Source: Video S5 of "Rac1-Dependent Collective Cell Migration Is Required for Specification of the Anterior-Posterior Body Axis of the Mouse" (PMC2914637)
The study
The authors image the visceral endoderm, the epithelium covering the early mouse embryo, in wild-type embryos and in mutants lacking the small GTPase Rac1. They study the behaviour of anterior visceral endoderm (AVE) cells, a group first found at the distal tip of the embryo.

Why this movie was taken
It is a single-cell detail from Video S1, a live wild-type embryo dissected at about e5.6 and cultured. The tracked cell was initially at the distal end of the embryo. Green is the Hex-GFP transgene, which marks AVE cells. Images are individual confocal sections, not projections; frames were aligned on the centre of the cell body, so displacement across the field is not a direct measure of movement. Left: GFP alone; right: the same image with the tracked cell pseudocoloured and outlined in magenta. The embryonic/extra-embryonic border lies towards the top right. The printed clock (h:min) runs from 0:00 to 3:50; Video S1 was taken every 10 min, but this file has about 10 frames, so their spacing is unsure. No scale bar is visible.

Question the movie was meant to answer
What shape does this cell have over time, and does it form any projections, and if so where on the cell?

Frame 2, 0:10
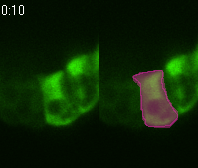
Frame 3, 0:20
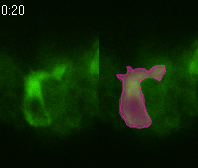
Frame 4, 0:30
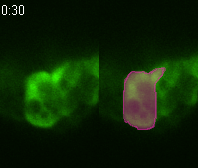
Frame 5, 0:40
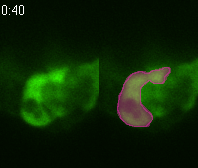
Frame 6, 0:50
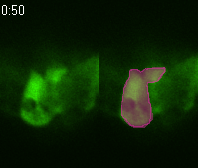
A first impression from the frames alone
The 'projection tip' lies about where a bright neighbour's basal end lay ten minutes earlier. Seen: at 0:10 a rounded, strongly labelled basal mass of a neighbour sits just beyond the tracked cell's border-side basal corner, across a dark gap. By eye, the patch called the tip at 0:20 has a similar offset from the tracked cell's bright mass, but is smaller and dimmer and now has a labelled link. A cleft reappears by 0:50. Inference: the patch may be the rear basal end of that Hex-high cell, cut at another depth. The link would then be transient contact between two Hex-high cells beneath a dim one, or, more speculatively, a bridge between sister cells. Either changes the story from one cell's protrusion to follower-leader contact. Against it, other label persists further toward the border at 0:20, which could be that neighbour.

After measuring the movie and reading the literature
Owner of a drawn cell 'projection' is unclear
In a movie of migrating cells in the early mouse embryo, a bright patch drawn as one trailing cell's projection sits near where a bright neighbouring cell's base lay ten minutes earlier, and the single image planes provided cannot tell which cell the patch belongs to.

The test that would settle this, tracing the patch through the original z-stacks, cannot be run on these files, and my main indirect test failed its control. The owner of the 'projection tip' remains unclear.

What is seen, in one cell of one embryo: at 0:00 and 0:10 a bright basal mass of a neighbour lies beyond a clear gap (saddle about 35% of its peak). At 0:20 a dimmer patch (144 against 220) lies at a roughly similar offset, (27,-13) against (20,-16), with a labelled link. It is bright at 0:30-0:40, and a shallow notch returns at 0:50. The reader's description is mostly right, but 'similar offset' is loose: the shift is about 6-13 pixels over the four frames.

Video S1 contains the same cells with the authors' outlines. After alignment, the 0:10 neighbour is their dark-blue leader. The later patch is not consistently so: it lies within the leader in 1 of 4 frames (0:30) and 4-6 S1 pixels outside it in 3 of 4. An apical peak where that neighbour's should be is clear in 1 of 4 frames. A bright S1 focus lies clearly near the patch in 2 of 4 frames and at chance at 0:20, and it could belong to either cell.

S1's outline of the tracked cell leaves out the extension in 4 of 4 frames. I first took that as evidence against ownership. A control shows the same outline also leaves out the cell's thin flares at 0:10 and 1:00, so it says nothing either way.

The untested part is ownership, contact and cause. Two readings remain near equal: a neighbour's base merged with the tracked cell by single-section outlining (about 45%), or the cell's own short projection, as published (about 40%). The embryo's roll between 0:10 and 0:20 makes different section planes likely (inference) and favours the first; the continuous label at 0:20-0:40 favours the second. A projection touching a neighbour is possible (about 13%). A sister-cell bridge has no support; the paper reports at most two AVE mitoses per embryo.

The paper shows these frames in Fig S8 as a projection and warns that packed trailing cells have uncertain contours. I class the finding as an outlining and sectioning ambiguity rather than new biology; a labelling error is not proven. Basal projections, overlap with cells ahead and neighbour exchange are already known. The doubt concerns one patch and does not extend to the leaders' long free projections or to trailing cells in general.

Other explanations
A. Genuine short basal projection of the tracked cell, the paper's reading: about 40%. For: linked label at 0:20-0:40; smaller basal flares of the same cell at 0:10, 1:00, 2:30 and 2:40; patch outside the leader's outline in 3 of 4 frames; the authors had the stack. Against: the swollen tip is as bright as the cell body at 0:30-0:40, unlike the dimmer free projections of S6 and S7 (by eye; those are different cells); at 0:30 it overlaps the leader's outline and has an apical peak beneath.

B. A true protrusion touching a neighbour's base: about 13%. It would explain both the plateau at 0:20 and the notch at 0:50. Contact is untested: the z-step is 2 µm and cytoplasmic GFP shows no membranes.

C. Cytoplasmic bridge between sisters: under 2%. No division is seen in this movie, and the paper reports at most two AVE mitoses per embryo.

D. Noise or display artefact: rejected. The patch is large, bright and unclipped in 4 of 4 frames.

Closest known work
- PMC2914637 (opened; source, nearest): basal projections of leading and trailing AVE cells, neighbour exchange, and uncertain contours of packed cells. Same cell and frames; it assigns the patch to the tracked cell.
- PMC3042994 (opened, excerpts): AVE cells exchange neighbours in an intact epithelium; their basal projections overlap non-AVE cells ahead. Differs: AVE over unlabelled cells, not AVE over AVE.
- PMC11511681 (opened, excerpts): lattice light-sheet of basal projections of the most anterior AVE cells; no trailing-to-leading contact in the excerpts.
- PMC4216468 (opened, excerpts): review; projections proposed to form new contacts.
- PMC3274502 (opened, excerpts): rosettes and intercalation; no test of this contact.
- PMC6553843 (abstract only): VE divisions and AVE migration.
Left as new: no biology; only a specific doubt about who owns one patch in one published example.

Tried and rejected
- S1's outline omitting the extension as evidence that it is not the cell's own: withdrawn. The control shows the same outline omits the thin flares at 0:10 and 1:00 too. At 2:30 and 2:40 the cyan outline could not be matched to the S5 cell (IoU 0.36, 0.27), so those frames are not used.
- Column and apical cap as evidence in 0:30-0:50: narrowed to 0:30 after measuring all frames.
- Free intensity matching of S5 to S1: good at 0:00-0:10 (r = 0.87) but chose an implausible scale of 1.0 at 0:20. A constrained version put 98% of the 0:20 patch in the leader at an unlikely rotation; outline alignment gives 0%, so I do not use it.
- S1 focus match as proof: at chance at 0:20 and does not separate the readings.
- S7 as an independent view: inconclusive.

